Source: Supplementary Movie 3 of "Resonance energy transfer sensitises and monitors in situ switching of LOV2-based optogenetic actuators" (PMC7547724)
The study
The authors attach different fluorescent proteins to light-switchable proteins built on LOV2, a plant domain that responds to blue light. They ask whether the choice of fluorescent tag affects how the switches respond to light in living cells.

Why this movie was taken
It is one of six example movies, one per construct, illustrating the behaviour of the tagged constructs under blue light. Cultured hippocampal neurons from newborn rats were infected with AAV carrying mScarlet-optoNES (neuron-specific synapsin promoter), without the extra spacer between tag and LOV2 used in other movies. The construct also carries signals that influence where a protein sits in the cell. The single greyscale panel is taken to be red mScarlet fluorescence; brightness reports the amount of construct at each place. The light dose is fixed (438 nm blue light in the paper's protocol). Example images were taken by widefield fluorescence with a 40x objective. There are 40 frames; the frame interval, exact illumination schedule and scale of this file are not given.

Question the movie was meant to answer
Does the distribution of the mScarlet-tagged construct within the neurons change during blue-light exposure, and if so where and how fast?

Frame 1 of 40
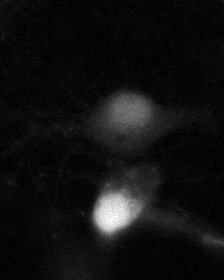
These hippocampal neurons are holding most of their mScarlet-optoNES in the nucleus, the distribution expected before blue light acts. In related LOV2 export tools, a nuclear export signal is built into the Jα helix, which stays docked on the LOV2 core in the dark and hides the signal, while an exposed import signal lets importins load the protein into the nucleus. Blue light makes the LOV2 flavin bond to a cysteine, the helix unfolds, and the exportin CRM1 can carry the protein out through nuclear pores; in darkness LOV2 refolds and import should win again. The experiment asks whether this balance shifts when mScarlet is the tag and no spacer separates it from LOV2.

Two neurons express clearly. In the lower one a rounded, very bright nucleus sits off-centre, with much weaker signal in the cytoplasm beside it and in a process leaving the soma. The upper neuron contains less construct, probably from lower expression or a different focal depth, yet its nucleus also outshines the surrounding soma. The faint body next to the bright nucleus may be that cell's own cytoplasm or a weakly expressing neighbour. Cytoplasmic signal is present, so retention is incomplete, though widefield blur contributes some. One frame cannot show whether illumination has begun.

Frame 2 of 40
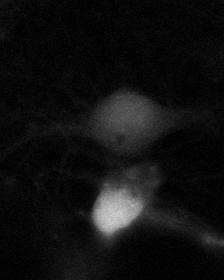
Both neurons are now exporting mScarlet-optoNES from the nucleus, so blue light has probably begun to act. In the lower cell the nucleus has lost about 18% of its signal while the cytoplasm beside it has gained about 15%, blurring the nuclear edge. The upper neuron's nucleus has lost about a quarter and its cytoplasm has gained too, but that nucleus still clearly outshines the soma, at about one and a half times its brightness. Bleaching would dim both compartments, so opposite changes in two cells indicate redistribution; a slight focus shift could add to the sharper detail, including the new bright specks.

The likely route is Jα unfolding, exposure of the export signal and CRM1 carrying the protein through nuclear pores faster than importins return it. Without timing, the rate in seconds is unknown. Export is incomplete, since neither nucleus is darker than its cytoplasm.

A dark spot in the upper soma now stands out, probably an organelle excluding the construct. The faint body brightens by more than a quarter. It shows no bright nucleus of its own, so it is probably a thinner or out-of-focus part of the lower cell's cytoplasm receiving exported protein, though a weakly expressing neighbour is not excluded.

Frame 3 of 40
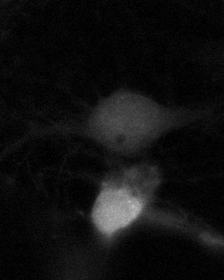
Export is continuing in both neurons, and the nuclear excess that remained is now almost gone. In the lower cell the former nuclear region dims by about a fifth while the cytoplasm on the side facing the thick process gains nearly a tenth and now slightly exceeds it. The upper neuron's centre fades by about a quarter towards the level of its brightening flanks, leaving a flatter, broader soma. Bleaching cannot raise the cytoplasm, so transfer still dominates. The absolute nuclear loss is smaller than in the previous interval, as expected when CRM1 has less nuclear cargo left and importins still return some protein.

The thick process also brightens, by roughly a sixth, so exported construct is probably spreading from the soma into the process.

Two bright puncta now stand out in the lower cell's cytoplasm. They are probably aggregates or lysosomes holding mScarlet, which tolerates acid fairly well (PMC10085801), made clearer by focus rather than newly formed. The faint body brightens by about a fifth, more than focus alone would readily give. Its gain in parallel with the crescent favours the lower cell's own cytoplasm.

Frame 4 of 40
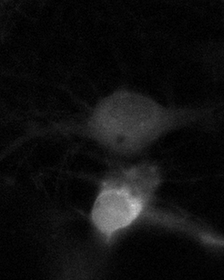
Both neurons have now passed the balance point: each nucleus holds less mScarlet-optoNES than the cytoplasm beside it, reversing the starting distribution. In the lower cell the nucleus reads as a large, round, dimmer area at about 70% of the crescent's brightness, edged by a brighter band along its upper border and a bright crescent of cytoplasm on the side facing the thick process. Because that crescent brightens while the nucleus dims, bleaching alone cannot explain the change. CRM1 export is probably still outrunning importin-driven return, though the nuclear loss per interval keeps shrinking, as a draining pool would.

The upper neuron's centre now lies about a fifth below its flanks, and a dimmer nucleus begins to show despite the weak signal. The lower nucleus keeps considerable signal, from unexported protein and probably cytoplasm above and below it in this widefield view.

The thick process and the faint body gain again along with the crescent, so exported construct is reaching beyond the perinuclear cytoplasm. Granular texture in the crescent may be organelles or aggregates; sharper fine processes suggest that a small focus shift also adds detail.

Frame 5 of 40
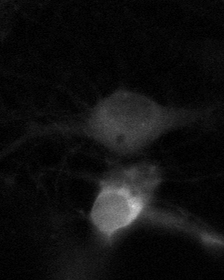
Both neurons now hold still less mScarlet-optoNES in the nucleus than in the surrounding cytoplasm, as export carries on past the balance point. The lower nucleus dims again, while its cytoplasmic crescent stays bright and the band over its upper side broadens, so the contrast across the envelope grows. In the upper neuron the oval nucleus now shows more clearly as a dimmer area, with brighter cytoplasm below it. The switch therefore works at both the low and the high expression level seen here.

CRM1 export probably still exceeds import, because the ratio has not levelled off. Bleaching may take some signal, but it would not by itself deepen the difference between compartments.

The brightest punctum in the crescent stays at the same place, which fits a stable aggregate or lysosome rather than freshly exported protein. The faint body barely changes in this interval, and neither does the crescent.

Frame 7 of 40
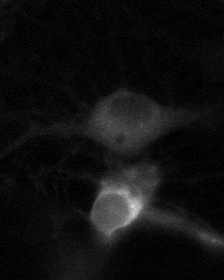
Both neurons keep clearing mScarlet-optoNES from the nucleus, so CRM1 export still exceeds importin-driven return and no plateau has been reached. The lower nucleus loses about a fifth of its signal over these two frame intervals while its cytoplasmic crescent gains about 5%. Its cytoplasm now stands out as a rim around most of the nucleus, including the thin strip along the lower side where little contrast was visible before. The upper neuron follows the same course, and its oval nucleus is now more clearly outlined against the cytoplasm.

The crescent gains little for the amount the nucleus loses. Exported molecules probably spread through the whole soma and into processes, and each interval now moves less protein than the early ones. The faint body brightens by a further 8% or so, again in the same direction as the crescent, while the thick process gains only slightly.

The nuclear interior stays fairly even, which fits a mobile, soluble pool draining from the whole nucleus. The punctum persists.

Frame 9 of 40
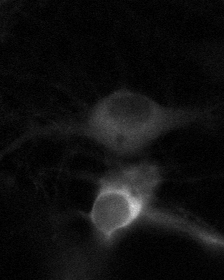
Both neurons are still losing nuclear mScarlet-optoNES, but only slowly now, so export and import are probably approaching a new balance. Over these two intervals the lower nucleus dims slightly while its cytoplasmic crescent holds its brightness. The upper neuron's oval nucleus also darkens a little against its cytoplasm. Each step is much smaller than the early ones, as expected when CRM1 has less nuclear cargo left and importins have more cytoplasmic cargo to return.

Part of the sharper nuclear outline is probably focus: the lower cell's rim and a thin process opposite the thick one become crisper, while the punctum blurs into the crescent. I therefore read only a modest further loss.

The lower nucleus still gives substantial signal. Some is probably out-of-focus cytoplasm above and below it, and the rest protein still inside, so the true degree of clearance is likely greater than it appears. The faint neighbouring body shows no clear nuclear clearing.

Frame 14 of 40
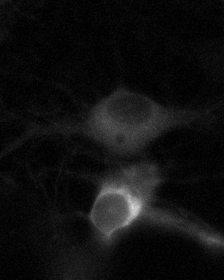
Both neurons are now close to a new balance, with mScarlet-optoNES held mainly in the cytoplasm. Over these five intervals the lower nucleus dims by only about 7%, less than it did in single early steps, while its crescent holds its brightness. The upper neuron's oval nucleus remains darker than its cytoplasm with little further change. Because the crescent does not fade with the lower nucleus, bleaching is a poor explanation for that loss; a trace of net export probably continues in the brighter cell while the dimmer one has already levelled off.

Such a plateau probably reflects continued shuttling, with CRM1 export matched by importin-driven return. Neither nucleus refills, which suggests that blue light is still renewing the unfolded Jα state; in darkness LOV2 would be expected to refold and import to regain the upper hand.

The lower cell's upper cytoplasmic band looks broader and softer, and fine processes sharpen and fade between frames, which fits focus drift rather than protein movement. The faint body is unchanged.

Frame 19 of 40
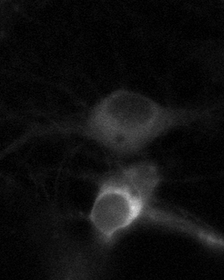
Both neurons are holding their new balance, with mScarlet-optoNES still mainly cytoplasmic and neither nucleus refilling. Over these five intervals the lower nucleus dims by only about 5%, while its cytoplasmic crescent stays within about 1%; the upper neuron's oval nucleus keeps much the same contrast with its cytoplasm. The brighter cell may therefore be finishing a trace of net export. The lasting cytoplasmic bias suggests that blue light is still keeping enough LOV2 in the unfolded state for CRM1 export to match importin-driven return.

A small dark spot becomes clearer in the lower cell's cytoplasm, between the crescent and the upper band. It is probably an organelle or vacuole that excludes the construct, like the one in the upper soma, or a gap between this cell and the faint body. The faint body's outline sharpens as fine processes elsewhere blur, so a focus change probably reveals the spot, though a moving organelle is possible.

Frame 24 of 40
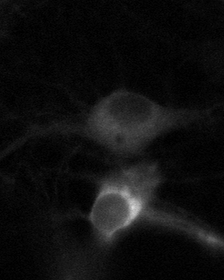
Both neurons are holding mScarlet-optoNES mainly in the cytoplasm, with no net movement across the nuclear envelope that I can separate from frame-to-frame flicker. The lower nucleus stays about as dim, its crescent about as bright, and the upper neuron's oval nucleus keeps its contrast with the cytoplasm. Neither nucleus begins to refill, so blue light is probably still renewing enough exposed export signal for CRM1 to balance importin-driven return. A fixed distribution cannot show that shuttling itself; slow return of exported protein would look similar.

The dark spot between the lower cell's crescent and upper band loses its contrast, and a brighter patch of cytoplasm now stands out beside it. The faint neighbouring body also softens, so a focus shift is the likely cause, although a moving organelle remains possible. The dark spot in the upper soma persists, which fits a stable organelle or vacuole that excludes the construct.

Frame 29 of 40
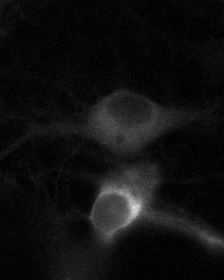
Both neurons are still holding mScarlet-optoNES mainly in the cytoplasm, and I see no net transfer across either nuclear envelope. The lower nucleus stays about as dim and its crescent about as bright, while the upper neuron's oval nucleus remains darker than its soma. Neither nucleus refills, so the illumination is probably still exposing enough export signal to offset importin-driven return. Stable contrast in both cells shows only that the two transport routes balance; it does not test whether the brighter cell's export machinery was saturated while its nucleus was draining.

The lower cell's crescent keeps bright granules at the same places, while the dark spot in the upper soma loses contrast, probably through a small focus change. Granules that hold their position within a steady cytoplasmic pool fit lasting aggregates or lysosomes better than newly exported protein. The brighter patch between the crescent and upper band now blends into its surroundings, so it was probably not a local accumulation of construct.

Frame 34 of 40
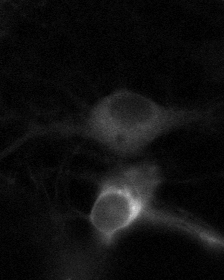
Both neurons are keeping mScarlet-optoNES mainly in the cytoplasm, and neither nucleus has refilled. The lower nucleus stays about as dim as before inside its bright cytoplasmic rim, and the upper neuron's oval nucleus keeps its contrast with the soma. Blue light is therefore probably still exposing enough export signal for CRM1 to offset importin-driven return. With no refilling phase so far, the movie says nothing about how fast the switch would reverse in darkness.

In the lower cell, the crescent's granules stay in place while small bright spots emerge in the band over the nucleus and the thick process shows clearer lengthwise streaks. Different depths of the cell are probably coming into focus, since total signal in these regions barely changes; organelle movement could contribute. The dark spot in the upper soma regains some contrast at the same place, so a stable organelle or vacuole that excludes the construct still fits.

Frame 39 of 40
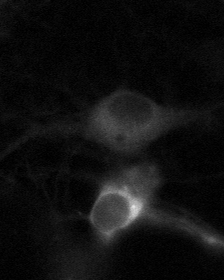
Both neurons end this stretch with mScarlet-optoNES still mainly in the cytoplasm, and I see no net transfer across either nuclear envelope. The lower nucleus stays an evenly dim disc inside its bright rim, and the upper neuron's oval nucleus keeps its contrast with the soma. Over the movie, most of the redistribution fell within roughly the first eight frame intervals and then held for about thirty. That fits CRM1 export settling against importin-driven return while blue light keeps renewing the exposed signal. With no refilling phase, reversal in darkness remains untested here.

A compact punctum stands out more strongly in the lower cell's crescent, while the spots in the band over the nucleus and the streaks in the thick process soften. These opposite changes point to focus. The punctum sits where one was visible early in the movie, so it is probably the same lasting aggregate or lysosome. The dark spot in the upper soma persists.

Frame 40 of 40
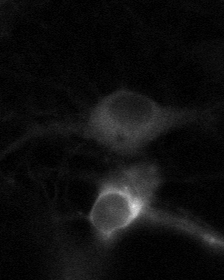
Both neurons finish the movie with mScarlet-optoNES mainly in the cytoplasm, and no net transfer is visible across this last interval. The lower nucleus stays dim inside its bright rim and the upper neuron's oval nucleus keeps its contrast, which fits CRM1 export still offsetting importin-driven return. The tag, joined without the spacer, therefore did not prevent redistribution in these two cells. Whether it slowed or limited it needs the companion constructs, and without a dark control or a refilling phase the link to blue light remains an inference.

In the lower cell the crescent's punctum softens slightly while a small spot sharpens in the band beside the faint body, as a small focus shift would produce. The upper soma's dark spot is unchanged. The lower nucleus stays even apart from its usual frame-to-frame grain, with no sign of re-import.

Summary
MScarlet-optoNES is shuttled by two opposing transport routes. In related LOV2 tools, importins load the protein into the nucleus in darkness, while blue light unfolds the Jα helix, exposes an export signal and lets CRM1 carry the protein out (PMC4748110). Here, both neurons begin with the construct concentrated in the nucleus (frame 1). By frame 2 both nuclei have dimmed and both cytoplasms have gained signal. Both cells pass the balance point between frames 3 and 4, after which each nucleus holds less than its cytoplasm. The nuclear loss shrinks with every early interval, much as a draining pool would; clearance is nearly complete by about frame 9, and from frame 14 to frame 40 the distribution barely changes. Each nucleus keeps about a quarter of its starting signal. This plateau probably reflects export balanced by import while light keeps renewing the exposed signal, though slow re-import after the light ended would look similar. The frame interval is not given, so these times cannot be converted to seconds.

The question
Yes: mScarlet-optoNES moves from the nucleus to the cytoplasm in both neurons. In the brighter cell the adjacent cytoplasm gains about a third by frame 4 while the nucleus loses over 40%, which bleaching alone cannot produce. The thick process gains about half by frame 9, so exported protein also spreads into processes. Nuclear signal falls halfway to its plateau in about 2.3 frame intervals in the brighter cell and 1.6 in the dimmer one. The movie answers where clearly, but how fast only in frames. It leaves the link to blue light as an inference, because it shows no marked light onset, dark control or refilling phase. Two cells also cannot show whether mScarlet without the spacer changes the response. In the companion mScarlet-spacer movie four nuclei clear more slowly per frame (halfway in about 5 to 10 intervals), but the authors caution that starting state and response size dominate such single-dose comparisons.

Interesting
Both nuclei keep signal at the plateau. This could be protein still shuttling, a fraction that cannot be exported, or cytoplasm above and below the nucleus. I am confident of the signal but unsure of its source. Confocal sectioning, with and without the CRM1 inhibitor leptomycin B, would separate these.

The brighter nucleus drains more slowly than the dimmer one (time constants about 3.2 and 2.3 intervals). Partial saturation of export at high expression could do this, but so could cell size or uneven illumination. In the mScarlet-spacer movie the brightest nucleus is also the slowest and the dimmest the fastest, though the two between do not follow that order. Confidence is low; plotting export rate against expression across many cells would test it.

The faint body beside the brighter cell roughly doubles its signal by frame 9, along with that cell's cytoplasm, and never shows a bright nucleus. It is probably a thinner or out-of-focus part of the same cell. A membrane marker or z-stack would settle this.

Bright granules hold their places in the brighter cell's cytoplasm almost throughout, within a steady pool. They could be aggregates or lysosomes holding mScarlet, which keeps fluorescing in worm lysosomes (PMC10085801). I am fairly sure they are lasting structures but unsure of their identity. A lysosomal marker such as LAMP1, imaged in z-stacks, and a comparison across tags would help.

